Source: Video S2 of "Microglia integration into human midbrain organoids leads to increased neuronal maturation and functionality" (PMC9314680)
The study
The authors derive macrophage precursors from human iPSCs of three healthy donors (lines K7, 163 and EPI), differentiate them into microglia, add them to midbrain organoids, and study the microglia and their effects on the other cells.

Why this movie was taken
It is part of testing the microglia on their own in 2D culture, before organoid work. Line 163 cells in a chamber slide were filmed live with zymosan particles (from yeast, S. cerevisiae). Grey is the transmitted-light image of the cells; green is most likely the fluorescent zymosan, though the paper does not state the colour for this video. Spinning-disc system; 100 frames over 3054 s (about 31 s apart, 51 min). The video was then edited, so playback may not be uniform, and no clock is printed. It opens with one labelled field (scale bar 50 µm); by the end there is an overview on the left (50 µm) and two enlarged views on the right (20 µm each).

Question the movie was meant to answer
How do the cells behave towards the zymosan particles, and do they take any up?

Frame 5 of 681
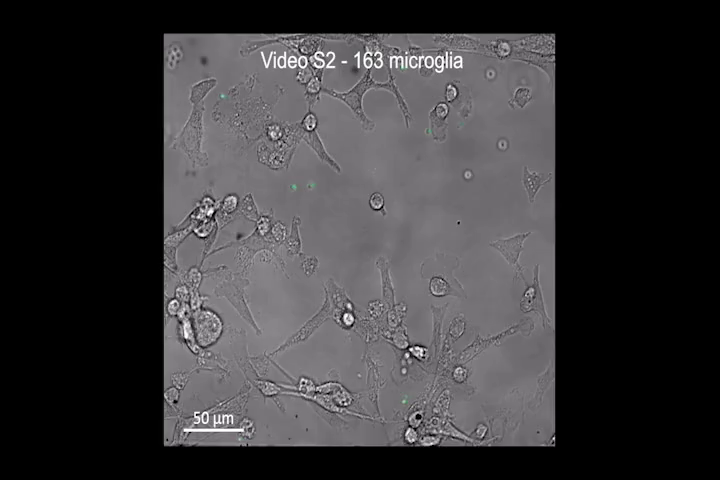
These are human microglia made from iPSC-derived macrophage precursors, the brain's resident phagocytes, here growing alone on a flat surface. In macrophages generally, Dectin-1 recognises zymosan's β-glucan, while the mannose receptor, complement receptor 3 and Toll-like receptors 2 and 6 also contribute (PMC4502309). Mouse peritoneal macrophages without Dectin-1 took up no zymosan, and BTK and Vav1 help build the cup, whereas Syk is needed for Dectin-1 uptake in dendritic cells but not in macrophages (PMC3694848). Actin pushes membrane around the particle and the cup closes into a phagosome, which matures by fusing with lysosomes. The experiment asks whether these cells find, bind and engulf zymosan, a basic test of microglial function.

At the start, the cells are adherent and varied in shape. Some spread thin, ruffle-edged lamellae, others stretch into spindles or extend a few thick processes, and rounded cells sit singly or in clusters. This mix suggests a motile population, though one frame cannot show movement. Many cell bodies look granular or vesicle-filled, probably from an active endolysosomal system; the very large rounded cell in one cluster could be swollen, fused or dying.

Zymosan is sparse. Two particles lie in open space between cells, while a few others lie at or near cell margins, including one by a broadly spread cell. That proximity could be early contact or chance settling, and I see no clear uptake yet.

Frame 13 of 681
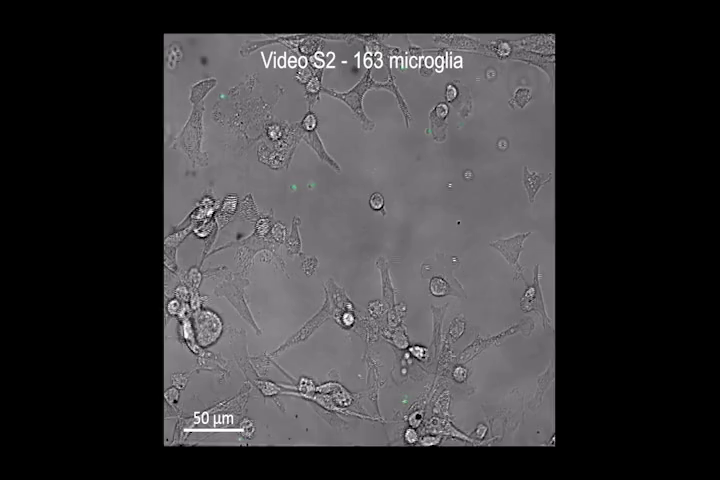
The microglia are already shifting, although only slightly. The rounded cells in the chain on the left move by about 2–3 µm, and a pointed cell beside them starts to round up; their striped look comes from this picture blending two successive acquired images, probably about 31 s apart, so it records real cell movement rather than vesicle rearrangement. Such small, quick changes fit actomyosin tension in cells that stay attached to their neighbours. Elsewhere the lamellae, spindle-shaped bodies and long processes keep their outlines.

The fluorescent zymosan remains where it was, both in open space and at cell margins, and I see no cup, engulfment or directed approach. Two refractile bodies without clear fluorescence have come into view over the lone spread cell's lamella. They are probably suspended material passing above it, perhaps weakly labelled zymosan.

This near-stillness says little about phagocytic ability, since engulfment generally plays out over minutes. The particles at cell edges could be bound to receptors or simply resting nearby; continued immobility fits either.

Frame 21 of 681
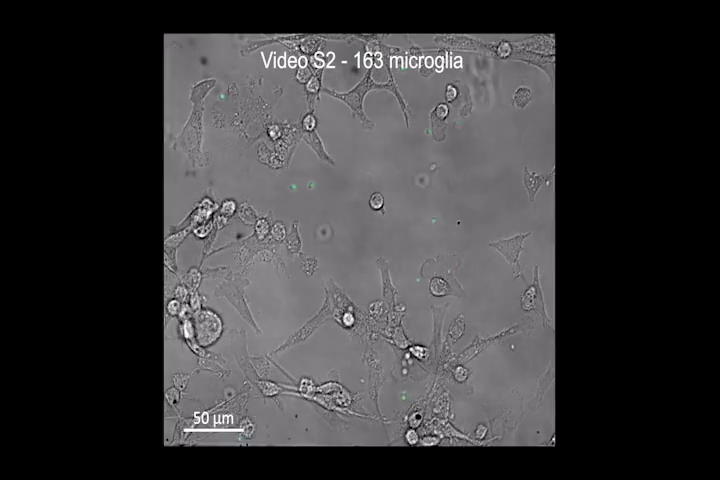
The microglia are now visibly remodelling their edges while fresh zymosan arrives from the medium. The lone spread cell has a sharper, curved lamellar margin, the tapering process below the upper cell cluster has shortened by roughly 5 µm, and the angular cell near the upper edge has rounded. Such quick, local protrusion and retraction probably reflects actin assembly at the margins and actomyosin contraction behind them. Cell bodies hardly move, so this is exploration in place, not migration.

Two zymosan particles have appeared, one in open space and one just outside the spread cell's lamella. Other suspended bodies drift between positions, so settling is the likeliest source; nothing shows the cells drew the particles in. The nearby lamella could now touch its particle, but I see no cup or uptake, and the older isolated pair stays put.

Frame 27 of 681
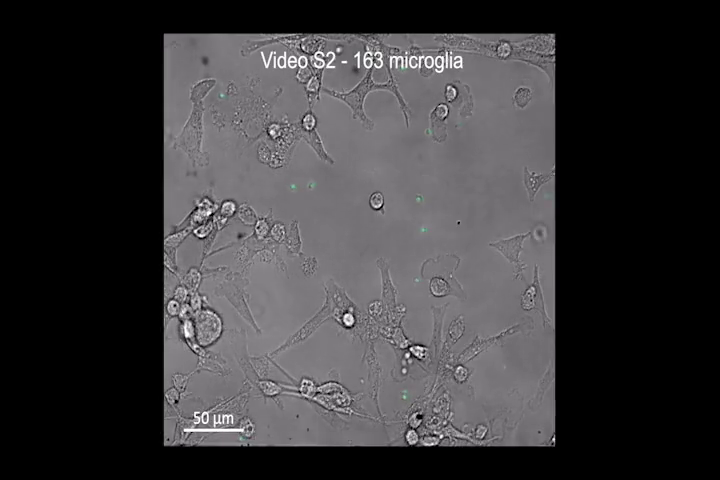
The microglia keep exploring with their lamellae while their bodies stay anchored. The lone spread cell's front sheet now has a complete, rounded rim, and one of the paired cells near the upper edge shows a wider curved lamella, though floating material partly hid it before. In the chain on the left, a pointed cell has broadened. These changes arrive in a single step, probably one acquisition interval of about 31 s, a speed that fits Arp2/3-driven actin assembly at the membrane.

Zymosan supply is still largely passive. Another particle has appeared in open space, and its neighbour seems to have drifted about 12 µm, although their identities could be swapped. No cell touches either, so fluid flow is the likely cause; the earlier open-space arrival had probably not settled firmly, as I suggested. The particle beside the spread cell's lamella shifts only 1–2 µm and stays outside, so neither capture nor uptake is evident.

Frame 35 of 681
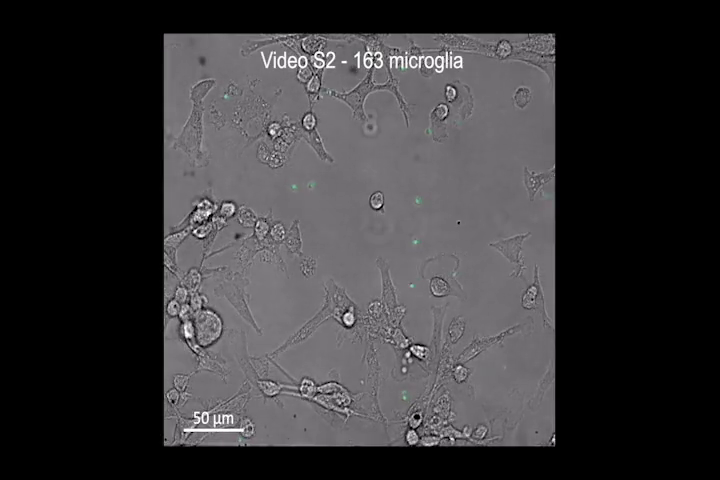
The microglia are still probing in place and have not captured the particle that looked most likely to be caught. The lone spread cell keeps its broad, curved lamella and anchored body, yet the zymosan beside it has moved about 6–7 µm away from the cell. It was therefore probably never firmly bound there, which weakens my earlier suggestion that the lamella might be touching it. A neighbouring open-space particle moved about 12 µm in roughly the same direction with no cell in contact, so shared fluid drift is the simpler explanation than cellular pushing. A second, faint signal now lies at the lamella's opposite margin, which may be contact or a particle above it.

Elsewhere, the branched cell near the upper cluster has narrowed and shortened one foot, probably by local actomyosin contraction, although a floating body now lies beside it. A faint new zymosan signal lies along another of its processes. This could be first contact or a particle passing above; staying put would support receptor binding. The particle beside the paired cells has held its place, but I see no engulfment.

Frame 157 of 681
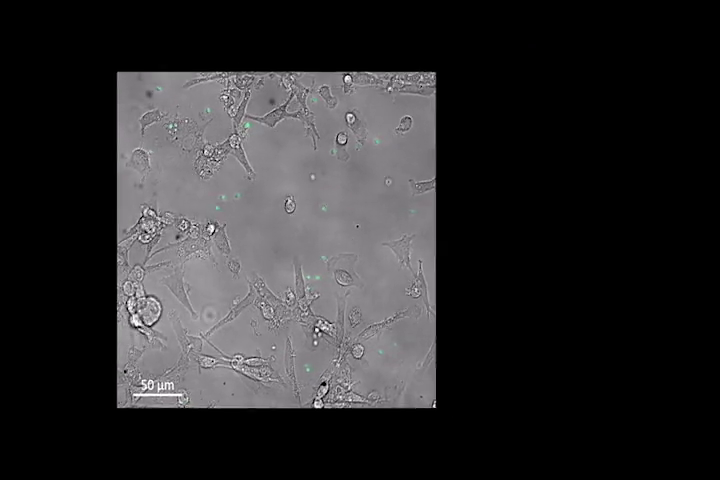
The microglia have moved from edge-probing to whole-cell remodelling, and zymosan is now resting on or beside cells rather than only drifting past. A bright signal lies beside the branched cell's process where it meets its neighbour. It appeared there in a single step soon after the faint one, about 7 µm from it, and has held its place ever since while ragged membrane formed next to it. Landing and sticking explains this better than transport along the cell, and receptor binding is plausible. On the granular spread cell, several round, refractile bodies have come to lie over the thin margin around the one particle seen before. They appeared a few at a time, which fits zymosan settling from the medium, although most of them barely fluoresce. I cannot separate inside from on top, and isolated particles in open space are just as still, so neither binding nor uptake is proven.

The tall cell narrowed in its middle to a thin thread and now appears as two bodies, more likely overlapping cells parting than division. The triangular cell extends a process to its neighbour, and the lone cell's lamella has squared off beside a particle. Zymosan also lies close to the spindle cell, without visible engulfment.

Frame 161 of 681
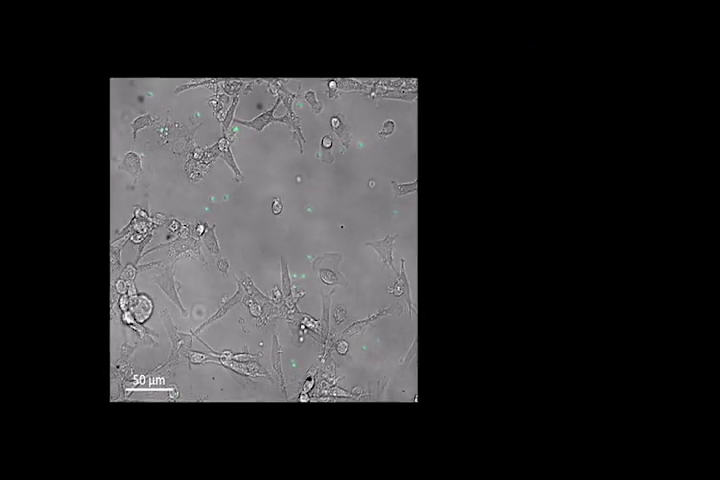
The microglia and the zymosan have not visibly changed. The whole field shrinks and slides together, scale bar included, so this is video editing rather than contraction or migration. Once that is allowed for, the lone cell keeps its squared lamella with a particle at its corner, the granular spread cell keeps the bodies over its thin margin, and the bright signal stays at the contact between the branched cell's process and its neighbour.

Even freely floating bodies and open-space particles keep their relative positions, so this is probably one acquired image held on screen. The cell-associated particles' stillness therefore adds no evidence for firm receptor binding, and the lack of cups or inward transport is no evidence against phagocytosis.

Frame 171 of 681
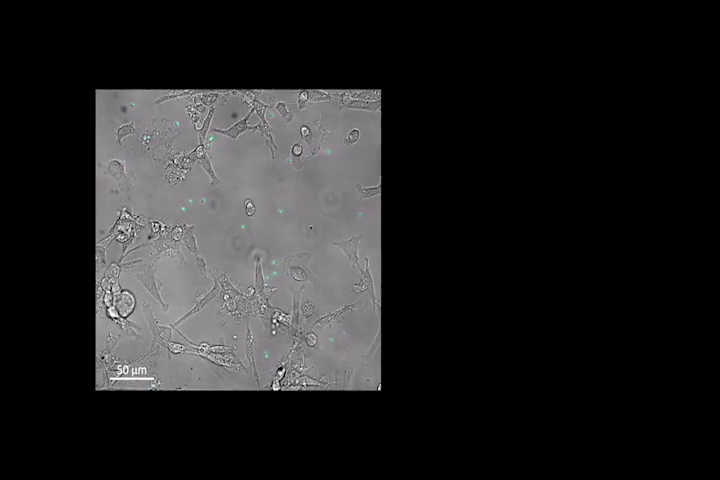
The microglia are remodelling again, which shows the earlier stillness was a held image. With the shrinking view allowed for, the upper of the paired cells near the top edge has spread a broad, ruffled lamella to one side. A small rounded cell below the left-hand chain has stretched into a spindle. Spreading like this probably couples actin polymerization at the membrane to new adhesions, while bodies stay largely in place.

The lone cell's squared lamella has become curved again, and the particle at its corner now lies about 10 µm along, not drawn toward the body. This argues against a firm hold; drift is the likelier cause, though a brief tug by the retreating edge is possible. A fresh particle has appeared in open space, probably settled from the medium.

The signals on the granular spread cell and at the branched cell's contact persist while nearby cells change shape. Binding is therefore plausible, but several untouched particles are just as stationary, so adhesion to the slide fits too. I still see no cup or uptake.

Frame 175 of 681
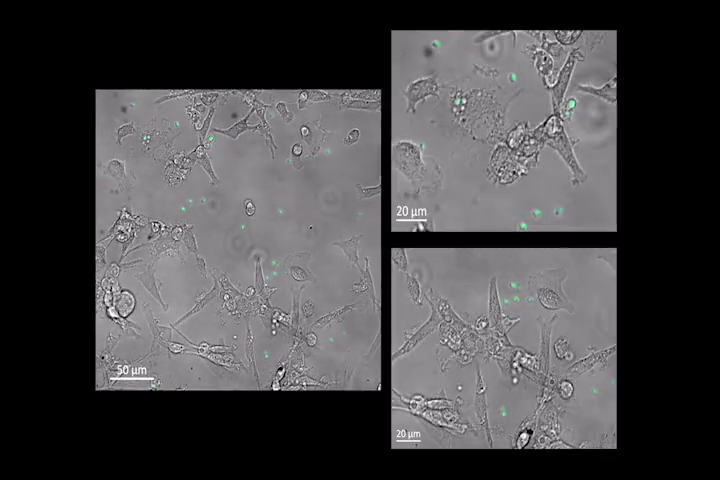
The microglia show no clear change in the overview, but the enlarged views show more closely how cells meet zymosan. On the granular spread cell, one distinct zymosan signal sits among several round, refractile bodies at its thin margin. Those bodies reached the cell from outside, so weakly labelled zymosan is likelier than vacuoles, though either could look like this. Sitting among them is suggestive of uptake, but a particle resting on top would look alike.

At the branched cell's contact, the bright signal lies against the side of the process with a fainter one beside it. This looks like surface attachment, with no convincing cup. Another particle touches the edge of a rounded, spreading cell nearby.

Below, the lone cell's lamella has angular corners and a concave side, probably membrane under tension between adhesions. A particle lies at its margin, close to the body; it was absent from the preceding image, so it has probably just arrived. The neighbouring particles remain outside, so engulfment is still undemonstrated.

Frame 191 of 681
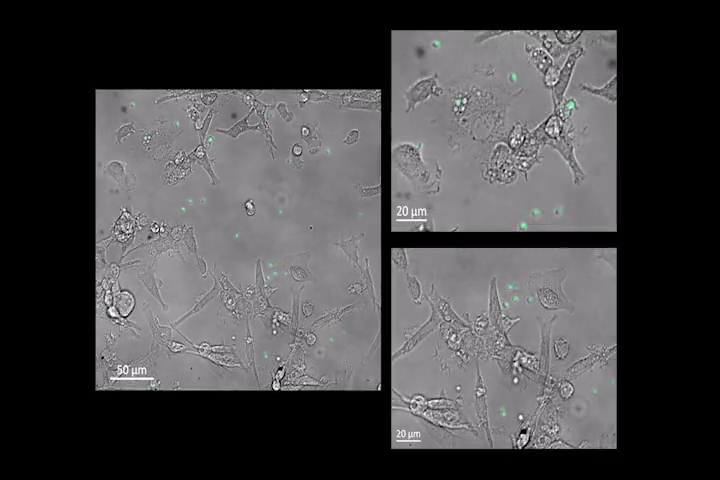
The microglia are pulling in and ruffling their edges, while most zymosan near cells stays put and loose zymosan drifts. The rounded, spreading cell has drawn its broad, faint lamella into a narrower, jagged fringe, and the upper of the paired cells has lost much of its newly spread sheet. The clustered cells also change outline and extend small spikes. This quick turnover probably reflects actin protrusion alternating with myosin-driven retraction.

The signal beside the branched cell's process now sits amid ragged, granular material that looks like membrane gathering around it, so my "surface attachment" reading may have been too simple. Early engulfment is possible, but a closed cup is not visible, and a focus change could alter its outline.

Zymosan holds its place among the granular cell's refractile bodies and at the rounded cell's edge. The rounded cell's lamella withdrew on the opposite side from its particle, so that stillness does not tell binding to the cell from resting on the slide. By contrast, one open-space particle moves about 14 µm without touching a cell.

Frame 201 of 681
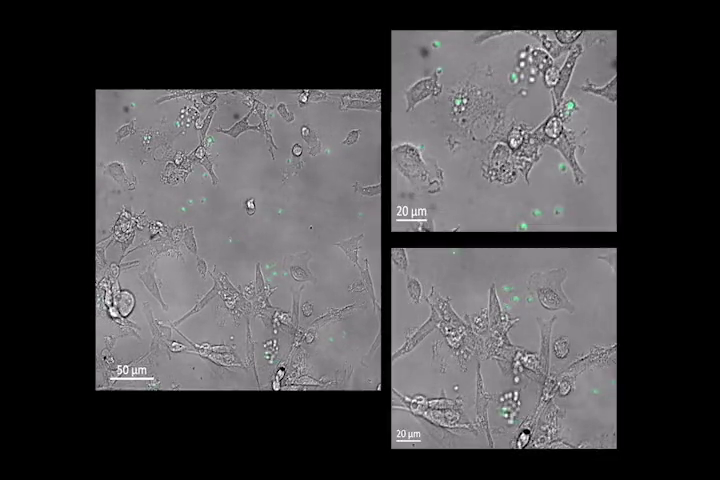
The microglia meet zymosan in bulk: clumps of round, refractile bodies arrive in single steps, one against a vesicle-filled cell near the branched cell, the other in a gap between cells of the lower group. Each body is about 3 µm, the usual size of zymosan, so the clumps are probably aggregates drifting in or settling from the medium. Most of their bodies carry little signal yet; the clear fluorescence at each site comes mainly from particles that already lay there. The fluorescence therefore probably underreports how much zymosan is present, through weak labelling, focus or movement between the two exposures. Blebs or vesicles shed by a dying cell are less likely, since neighbouring cells do not shrink or fragment.

Similar bodies already lay on the granular spread cell and beside a cell in the lower group.

New particles also lie at the tip of a small angular cell and close to the branched cell's foot. The upper clump borders a cell, so uptake could follow, but I see no cup yet. Meanwhile the spindle cell's bulge flattens, and the lone cell keeps its angular lamella.

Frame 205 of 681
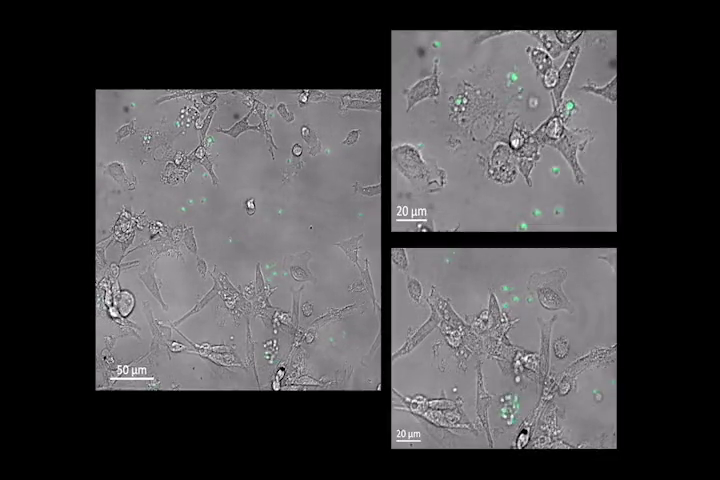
The microglia did not keep the zymosan clump that arrived in the upper area. The clump beside the vesicle-filled cell has gone from the enlarged view, leaving the particle that already lay there and a few faint new signals outside the cell (the overview is held on an earlier image and still shows it). About a dozen particles could hardly be engulfed this fast without the cell swelling, so the clump probably floated past or was carried off by flow.

The angular cell shoots out a slender process within one step, and its tip ends about 3 µm short of the particle that had touched it, which now lies about 7 µm further out. The cell may be following or probing the particle, or pushing it; it has not caught it. The particle by the branched cell's foot has drifted about 5 µm, so that contact was loose.

The lower clump stays between cells, with more bodies fluorescing, perhaps as they come into focus. The signals on the granular spread cell and beside the branched cell's process persist through this movement, strengthening the case for firm binding or uptake there. The branched cell widens a ruffled lamella, probably by actin assembly.

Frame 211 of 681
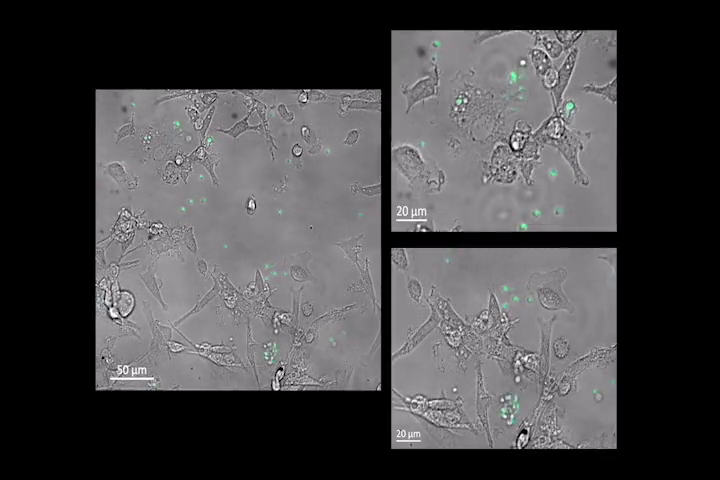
The clustered microglia reshape their surfaces in one quick step, while loose zymosan keeps moving through the medium. The bright, rounded cell beside the vesicle-rich one pushes out a smooth, domed protrusion roughly 10 µm wide. This could be a pressure-driven bleb or a curled, actin-based ruffle, and no zymosan is visible inside it. The vesicle-rich cell loses its round outline and gains ragged lower edges, probably from local adhesion and protrusion; its body stays in place.

Faint fluorescent streaks appear near the bright particle beside the granular spread cell, together with blurred rings elsewhere, which fits particles floating above the focal plane. The overview now also lacks the upper clump, supporting its having drifted off rather than been eaten.

Through this traffic, the signals among the granular cell's refractile bodies and beside the branched cell's process hold position, so binding or earlier uptake there remains likely, but I see no cup closing. The lower group shows no clear change.

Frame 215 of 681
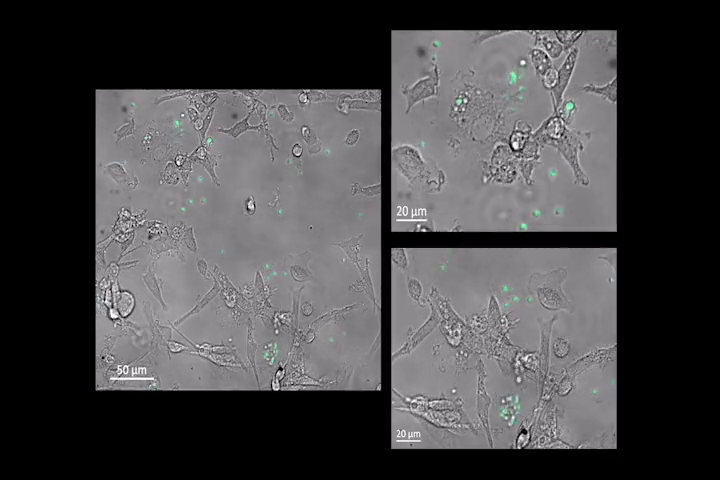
The microglia of the lower group are reworking their surfaces and contents while the zymosan clump beside them stays outside any cell. One rounded cell in the cluster changes from bright and uneven to flatter and finely granular, and the refractile compartments in its neighbour are rearranged. The spindle cell's upper process looks broader and more jagged. These changes probably combine cortical actin turnover with vesicle traffic, although a slight focus shift could add to the granular look.

The clump keeps its place in the gap between cells, with its particles shifting only slightly. No membrane visibly extends to surround it, so it may be stuck to the slide or to itself. An isolated particle away from cells drifts about 8 µm. The particles between the cluster and the lone spread cell hold position, as does that cell's lamella.

The upper enlarged view looks unchanged, probably because it shows a held image, so the persistent signals there add no new evidence for binding or uptake.

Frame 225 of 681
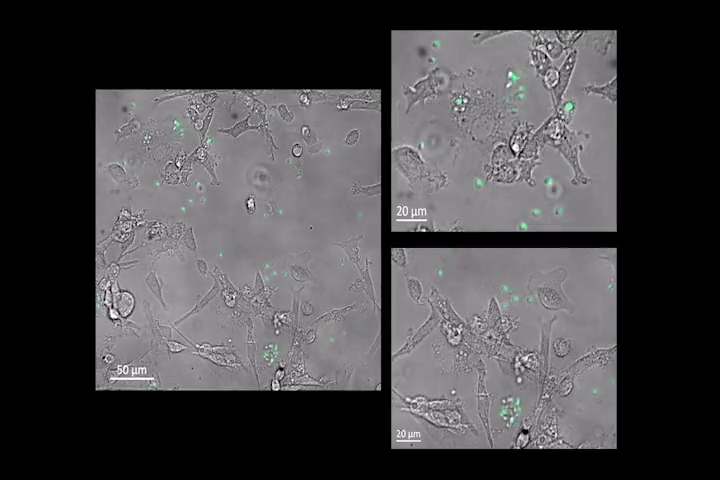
The clustered microglia keep turning over their surfaces quickly, and one zymosan particle has newly come within their reach. The domed protrusion on the bright cell is gone within one step, replaced by a ragged, spiky edge, so it was a short-lived bleb or ruffle rather than a phagocytic cup. Its vesicle-rich neighbour now has a fluorescent particle just outside its ragged fringe, with a narrow gap of roughly 2 µm still between them. It came from the medium, as no process reached for it. The oval cell nearby flattens its curled edge into a ragged fringe, probably as actin protrusion and adhesion are renewed.

More zymosan gathers outside the granular spread cell, where only faint streaks were before, probably as particles sink into focus. The particle near the branched cell's foot shifts about 6 µm, so it is still loose.

The signals among the granular cell's refractile bodies and beside the branched cell's process again hold through this traffic. The latter sits within a rounded, granular outline, which is suggestive of engulfment, but I cannot see closure. The lower clump remains outside the cells.

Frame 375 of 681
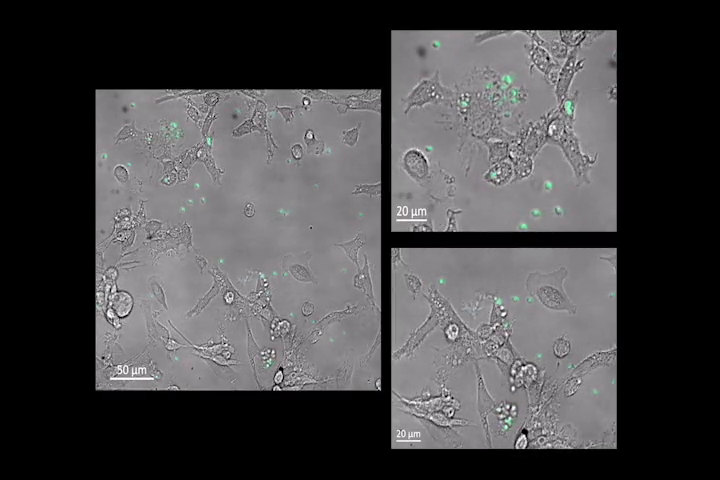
One microglial cell now shows the best evidence of phagocytosis so far. The vesicle-rich cell first extends a ragged fringe of spikes to the zymosan that lay just outside it, and the particle then shifts about 5 µm as contact forms. It sits for several minutes in a small bulge at the cell's edge, then moves about 8 µm further in as the bulge merges into a smooth, rounded outline, ending among the refractile compartments. From contact to this point takes roughly 8–9 min. This is the order expected when actin closes a cup and the phagosome is drawn inward, though a transmitted-light view can't fully exclude a particle riding on top.

The granular spread cell has extended its ruffled margin around the group of particles that lay outside it. Its nucleus stays in place, so it is spreading over them rather than migrating, and active gathering now looks likelier than the simple sinking I proposed. At the branched cell's contact the two signals have merged into one larger one lying at the edge of the process outline, either internalized or firmly held. In the lower group, particles now line the triangular cell's edge, and the spindle cell bulges toward the clump, which stays outside.

Most settled open-space particles barely move. The oval cell rounds up without taking its neighbour, which shifted about 5 µm without contact and then stayed still.

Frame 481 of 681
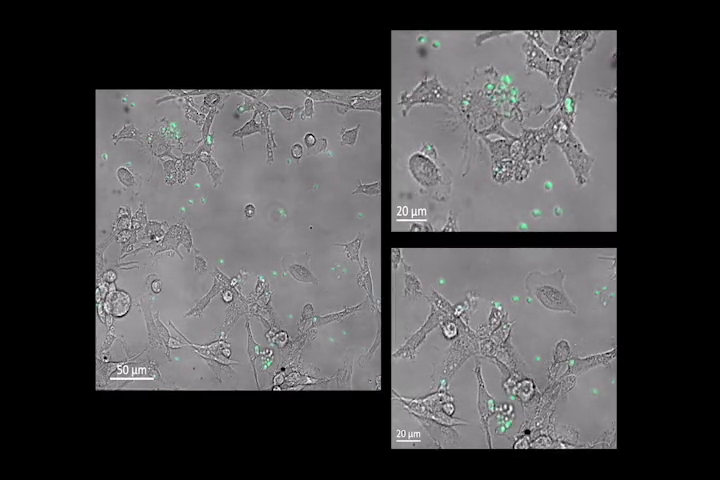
A second microglial cell now reaches for its zymosan. The oval cell, which I last noted as leaving its neighbour alone, pushes out a thin process from its edge and within about two minutes wraps ragged membrane around the particle. The zymosan had not moved measurably for many minutes before that, so the cell goes to the particle, probably by local actin assembly followed by receptor-driven cup formation. Closure and inward transport are not yet visible.

In the lower group, the spindle cell's bulge now carries a bright signal beside the clump, so it has probably captured zymosan from a source I earlier described as uneaten, though overlap remains possible. A cell with a long, thick process has advanced its end onto a particle that had settled just ahead of it, and the particle now lies at that end.

The vesicle-rich cell keeps its signal as its outline changes, but the signal fades to about a third while open-space particles stay bright. The particle may have moved out of focus inside the cell, or its label may be dimming. The granular cell and branched cell also keep their loads. Zymosan in open space stays put, and the particles beside the lone lamellar cell are not engulfed, so engagement is selective or depends on chance contact.

